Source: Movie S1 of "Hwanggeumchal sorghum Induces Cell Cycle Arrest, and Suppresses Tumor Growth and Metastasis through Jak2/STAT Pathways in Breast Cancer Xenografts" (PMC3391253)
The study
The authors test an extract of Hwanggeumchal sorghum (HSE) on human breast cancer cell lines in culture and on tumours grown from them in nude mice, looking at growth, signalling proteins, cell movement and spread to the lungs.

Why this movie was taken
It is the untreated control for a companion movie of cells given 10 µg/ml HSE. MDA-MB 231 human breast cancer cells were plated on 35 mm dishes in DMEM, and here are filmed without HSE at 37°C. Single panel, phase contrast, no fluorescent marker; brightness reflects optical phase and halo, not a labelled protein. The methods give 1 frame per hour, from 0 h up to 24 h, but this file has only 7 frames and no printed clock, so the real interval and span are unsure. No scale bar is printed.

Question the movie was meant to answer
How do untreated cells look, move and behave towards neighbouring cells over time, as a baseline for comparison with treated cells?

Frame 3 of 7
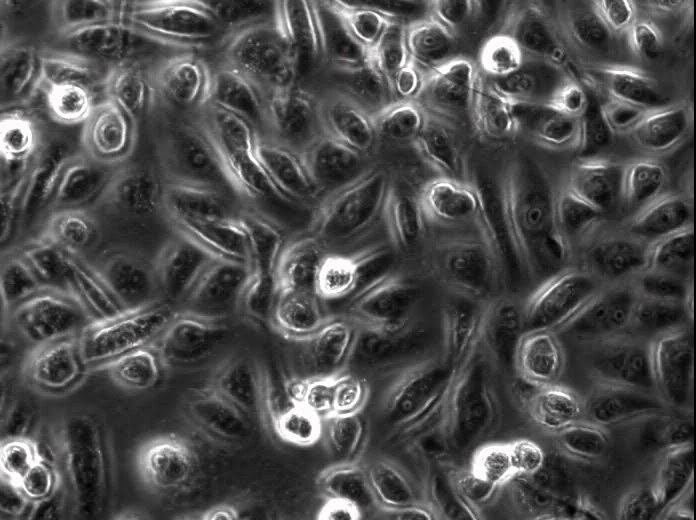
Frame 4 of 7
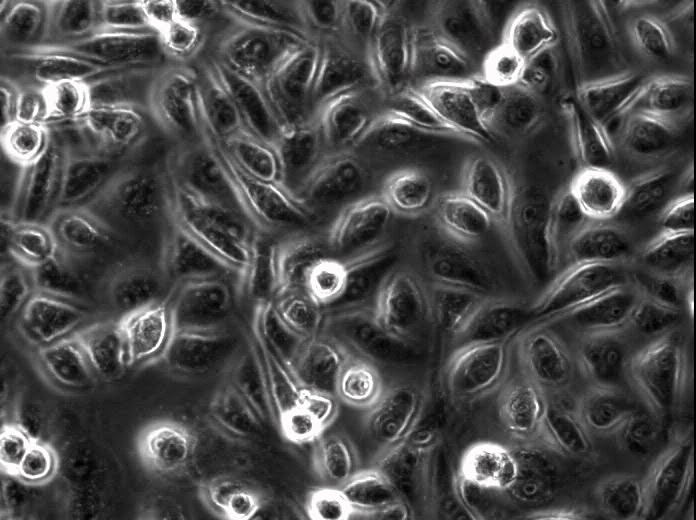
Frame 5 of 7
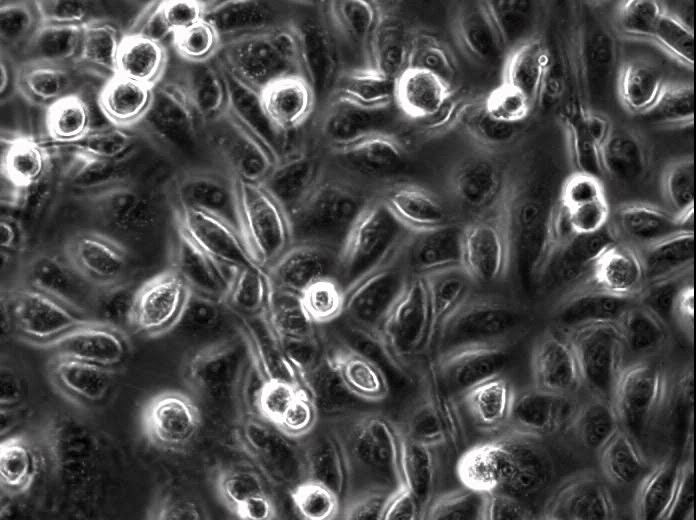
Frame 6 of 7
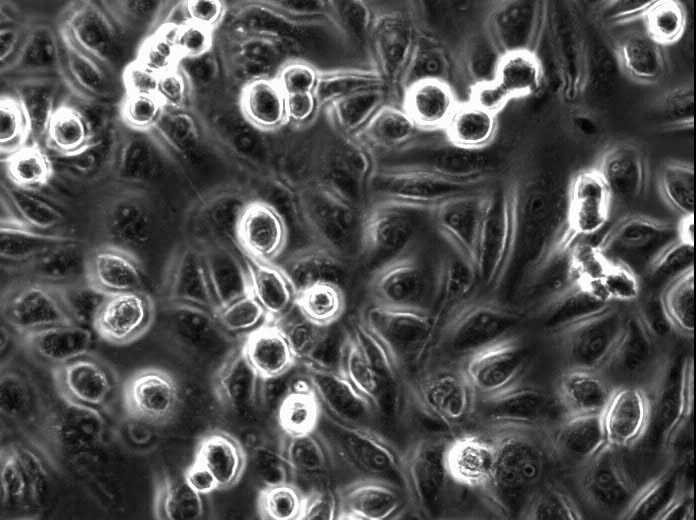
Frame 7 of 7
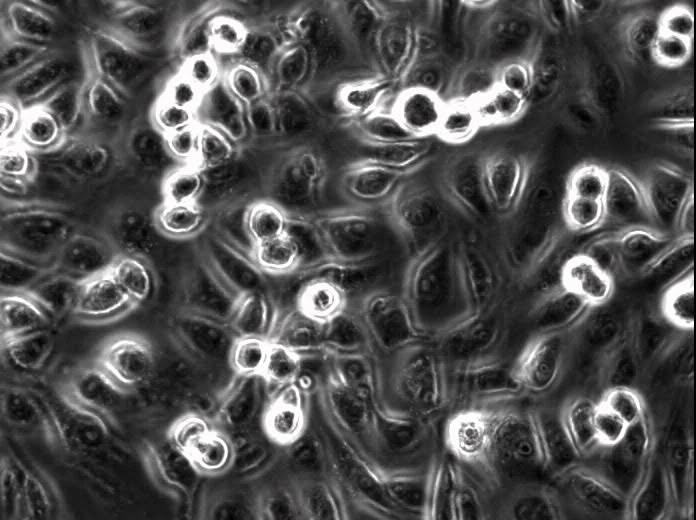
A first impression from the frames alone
Rounded cells line up into a lengthening, bead-like chain instead of appearing at scattered sites. Seen: a few refractile cells at the top edge in frame 4, two large touching round cells below them in frame 5, about four smaller ones in frame 6, and a line of roughly seven or more round or oval cells in frame 7. A shorter row forms at the upper right. Known: cell divisions in a weakly cohesive line need not be spatially ordered, and daughters normally respread and part. Inference: related cells may divide nearly together along a shared axis and stay attached, or rounding may spread through contact as neighbours lose adhesion. A scratch, fibre or matrix track could also guide the line. Simple mitotic accumulation explains the numbers but not the linear order.

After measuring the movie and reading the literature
Round cancer cells bunch into short rows
In one untreated dish of breast cancer cells, eight bright round cells form a bent row near the top edge; nearby cells dividing and staying in contact is the likeliest cause, but the cell sizes do not fully fit division, and the row is not reliably more orderly than chance.

What cannot be tested comes first. The film has seven widely spaced, unlabelled frames, so kinship, mitotic stage, adhesion and viability are unknown. The one size test of division went against it.

What is seen is one row. Near the upper left, 2 touching round cells in frame 4 become 4 in frame 5, about 7 in frame 6 and 8 in frame 7, spanning 190 px. A shorter row forms at upper right. The first reader's description is right.

Division is the obvious cause of round cells. Two large ones in frame 5 give way to smaller bodies in frame 6. Outside the row, 2 of 12 large-round observations become clear doublets, 3 more may, and at least one cell stays large and round over frames 5-7. Yet the four frame-6 bodies hold only 0.29-0.50 of the volume of the two large cells, whereas the 2 clear divisions outside conserve volume (0.91-1.04). Merged halos may cause part of this deficit; shrinking, fragmentation or mistaken identity may cause the rest. Local division with lasting contact, perhaps mixed with dying cells, remains my best reading at about 50%.

The row also shifts. Six matched cells move about (+27,+38) px while 12 others average (-9,-4), better explained by a common shift than by independent steps of assumed size (P=0.007). But the template match is weak and shifts of 30-40 px occur elsewhere. A stage shift is excluded, and a fixed scratch is unlikely.

The linear order is not secure. Against random sister pairs, clustering is P=0.03-0.045 at one link distance, but 0.16, 0.34, 0.47 and 0.10 at 34, 40, 44 and 54 px. Groups of five or more with elongation at least 3 appear in 24% of simulated fields. The exact size and length seen is rare (0.6%), but that target was chosen afterwards. A clump is already present in frame 1.

The treated movie is no clean negative: the automatic measure finds rows in 6 of its 7 frames, against 2 of 7 here, though by eye they are mainly retracting, blebbing cells. No other control was filmed.

The paper prints frame 7 as Fig. 7C ii, rows included, without comment in the passages read; Fig. 3 does not bear on position. The nearest known result is stronger cell-cell adhesion of mitotic cells in other lines. What is left is one row in one field: low interest until dense, lineage-resolved filming of many fields.

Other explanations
1. Dying, detaching or fragmenting cells gathered loosely, wholly or in part: about 35%. For: volume ratio 0.29-0.50, fragmented dark bodies in the row in frame 6, group shift. Against: clean separate round bodies in frame 7. 2. Related cells dividing nearly together: about 20%, may overlap with the best reading; cousins have correlated cycles, no lineage here. 3. Contact-spread rounding: about 10%; flat neighbours beside the row stay spread. Untested. 4. Fixed scratch or fibre: about 5%; the visible thin line in frame 6 runs away from the row, and the row shifts. A movable fibre under the halo is not excluded. 5. Chance alignment of a clump: explains the linear order as well as any cause, about 65% for the linearity alone. 6. Stage drift or splice: under 3%. Causes overlap, so figures do not sum to 100.

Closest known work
Nearest opened: PMC10104879 (passages): mitotic cells reduce matrix adhesion and strengthen adhesion to adjacent cells in HeLa, with stronger cell-cell adhesion also in MDCK and MCF7. Same ingredient; differs in having no rows and not testing MDA-MB 231 in the passages read. Left as new: only one row-shaped clump in one field. PMC2007842 (opened): mitoses in a fibroblast colony agree in general with random placement, with an unestablished hint of excess in crowded squares. PMC7018508 (opened): correlated cousin cycle lengths. PMC7614879 (opened): Ras changes rounding and speeds respreading; no chains in passages read. PMC9367390 (opened): 3D aggregates, not relevant. PMC4696517 and PMC5505699: listing only, not opened.

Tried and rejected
Volume-conserving division of the two frame-5 cells into the four frame-6 bodies: not supported (0.29-0.50, against 0.91-1.04 in 2 of 2 cases outside). Order beyond chance: not robust. Movie S2 as a clean negative: rejected, the same automatic measure finds rows there. Stage drift or splice. Fixed scratch as sole guide. Late-only clumping: a clump exists in frame 1. Ten searches returned no listing about rows of rounded cells in this line. Not possible: lineage, H2B or membrane labels, many fields, finer time steps.

